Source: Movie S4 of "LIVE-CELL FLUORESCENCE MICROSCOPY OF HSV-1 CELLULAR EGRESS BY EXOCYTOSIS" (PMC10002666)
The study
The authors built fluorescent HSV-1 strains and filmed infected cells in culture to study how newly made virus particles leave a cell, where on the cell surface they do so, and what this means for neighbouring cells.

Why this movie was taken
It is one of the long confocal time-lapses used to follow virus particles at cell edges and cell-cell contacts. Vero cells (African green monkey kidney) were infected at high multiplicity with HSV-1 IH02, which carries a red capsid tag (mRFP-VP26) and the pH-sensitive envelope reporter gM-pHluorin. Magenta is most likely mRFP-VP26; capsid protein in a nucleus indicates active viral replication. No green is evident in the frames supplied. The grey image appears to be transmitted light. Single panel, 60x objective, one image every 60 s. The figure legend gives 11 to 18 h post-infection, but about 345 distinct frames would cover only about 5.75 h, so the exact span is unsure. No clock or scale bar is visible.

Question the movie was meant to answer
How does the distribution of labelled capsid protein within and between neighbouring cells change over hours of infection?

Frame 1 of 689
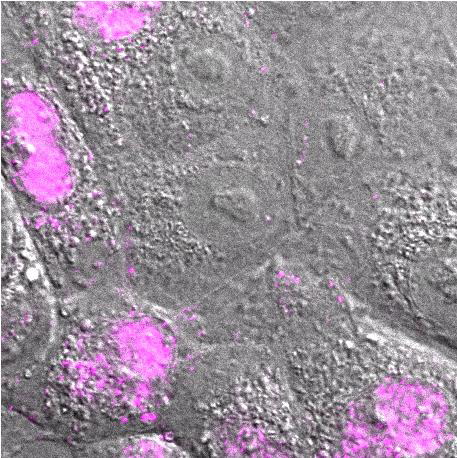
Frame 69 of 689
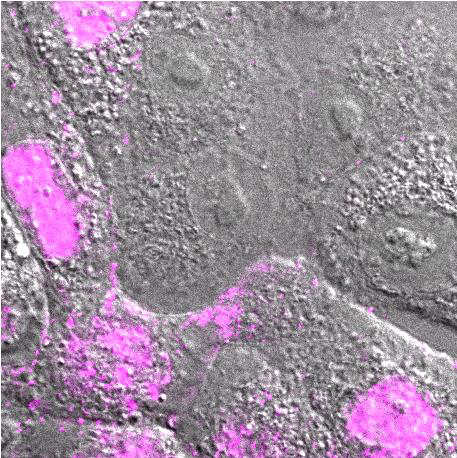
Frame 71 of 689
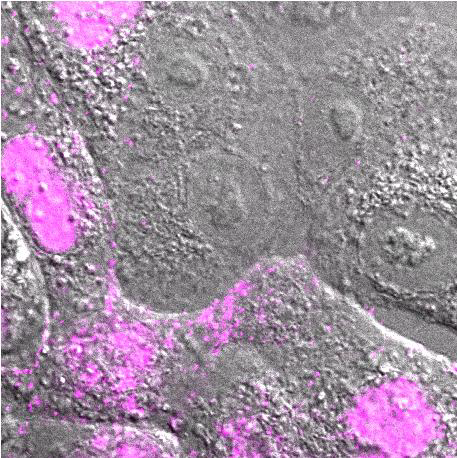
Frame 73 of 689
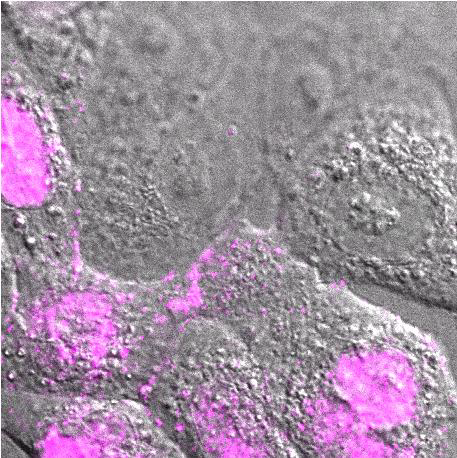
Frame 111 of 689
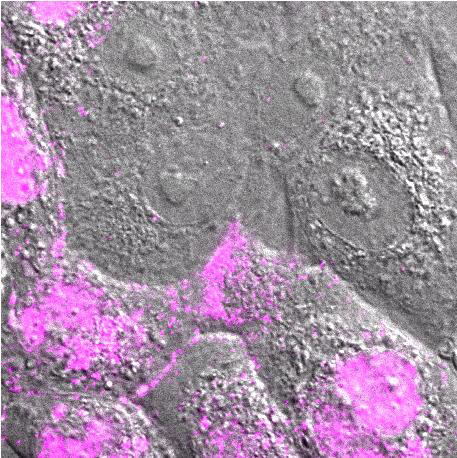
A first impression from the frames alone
A cell with an unusual lobed nucleolus polarises its organelles and collapses without nuclear VP26. Seen: from the first frame its nucleolus is large, coarse and lobed, unlike the smoother nucleoli of the other negative cells. It resolves into separate beads (276-335) and loses relief by about 393. The granules surround the nucleus at 99-118 but lie almost wholly on its far side from the infected cell by 158-213, well before the collapse at 354-393. No nuclear VP26 is evident. Inference: the cell may be on a different path, such as infection blocked before late genes, stress from neighbours, or an unrelated defect, with nucleolar form and organelle polarity as early warning signs.

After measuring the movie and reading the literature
Capsid-negative cell with lumpy nucleolus shrinks among infected neighbours
One cell with no detectable viral capsid protein shrinks abruptly beside infected cells; its lumpy nucleolus was present about five hours beforehand and the apparent shift of its organelles mostly follows cell shape, so neither is shown to be a warning sign, and whether it was infected or dying is untested.

One of four followed VP26-negative cells in this HSV-1 movie collapses, and it is the one with a lobed nucleolus. The first reader suggested that nucleolar form and displaced granules warned of a different path. No viral early marker, death marker or mock control exists here, so that path cannot be tested; one case cannot show an association.

The printed times in Fig. 9B match one file frame per minute. The film covers about 6:23-17:51 h after infection, and the collapse about 12:07-12:55 h.

The nucleolus is coarse as soon as it can be seen whole, with relief 19-27 over frames 41-315 against about 8-17 in the comparison cells early on. It does not clearly break into beads: peak counts hardly change, although rounder bodies appear from about 325. Its relief fades during collapse, not before.

Granules are already mostly on the side away from the infected cell at frame 99. They exceed the share expected from cytoplasm area by 0.12-0.18 at 99-159, a modest real asymmetry, but only by 0.02-0.08 later, when polarity looks strongest. The growing polarity is therefore mainly the nucleus moving to the edge of a narrowing cell.

VP26 is at the display floor until just before collapse. A later small rise overlaps the first rise of a genuinely positive cell, which counts against a clean negative. It decays with distance from neighbouring magenta much as background does, unlike the positive nucleus at 433, and later returns to the floor. Colour bleed is likeliest; weak expression is not excluded.

The simplest account is a stressed, probably dying cell among rounding infected neighbours. A rounded VP26-bearing cell lies against it from about 213-237, before retraction at about 341-349; this is only timing. Blocked infection is a serious rival: two of two cells that turned positive gained nucleolar relief first, but so did the one that stayed negative. HSV-1 is known to rearrange nucleoli, infection can be abortive and an ICP27-null virus kills Vero cells.

The paper shows the collapse in Fig. 9B without discussing it; Fig. 8 does not help. Media-3 shows no repeat and two movies cannot test it. Nearest work is PMC6570482 on abortive infection; what is new is one unmarked record. An ICP4 reporter and mock-infected films under the same light would decide.

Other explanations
(1) Infection blocked or delayed before visible VP26, then death, about 30%. FOR: in the left cell nucleolar relief rises from 13 to 21 (277-337) before VP26 is clear at about 421-433; upper-right also rises (17.8 at 441, 23.2 at 577) before VP26 by 631. HSV-1 gathers vesicles beside the nucleus, and ICP27-null virus kills Vero cells. AGAINST: upper-left rises from about 12 to 21 with no nuclear VP26 to 685, so 3 of 3 comparison nucleoli gain relief but 2 of 3 turn positive: not specific, and focus or thickness could drive it. No early viral marker.
(2) Mechanical pulling or lost attachment as sole cause, about 15%. FOR: contact on both sides, retraction fibres. AGAINST: 0 of the 3 other followed cells collapse although they also border infected cells or particles.
(3) Mitotic rounding, under 3%: nuclear outline persists, no division or respreading.
(4) Strong VP26 outside focus, about 2%: nucleus sharp in DIC. Weak VP26 below the clipped floor remains possible and belongs with rival 1.

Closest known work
Nearest: PMC6570482 (opened, passages): live imaging and single-cell RNA show abortive and variable HSV-1 infection, the state proposed here; differs in using fibroblasts, with no nucleolar or collapse readout in the passages read. 
PMC10002666 (opened): source; same cell drawn, undiscussed. 
PMC3019417 (opened): HSV-1 redistributes nucleolin, B23, fibrillarin and UBF, B23 also in Vero; molecular, no fate link. 
PMC6518028 (opened, passages): Vero apoptosis with ICP27-null virus or ICP0 expression; blocked infection can kill, scored in populations. 
PMC9262197 (opened, passages): juxtanuclear vesicles in infected U2OS/HFF. 
PMC4621119 (opened, passages): HSV signals to uninfected neighbours, inducing DNA synthesis, not collapse. 
PMC10165398 (abstract only): detachment drives interphase rounding, no virus. 
Left as new: only one label-free, timed record of a VP26-negative cell with a coarse nucleolus collapsing.

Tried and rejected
Bead resolution by peak counts: no clear step. True organelle polarisation: granule excess over cytoplasm falls rather than grows; robust to jitter. Weak nuclear VP26: rise overlaps early onset in the left cell, but decays with distance from magenta like background. Relief as a predictor of VP26: also rises in a negative cell. Grey level shifting R-G: no, 3.06-3.32. Time axis checked against Fig. 9B.

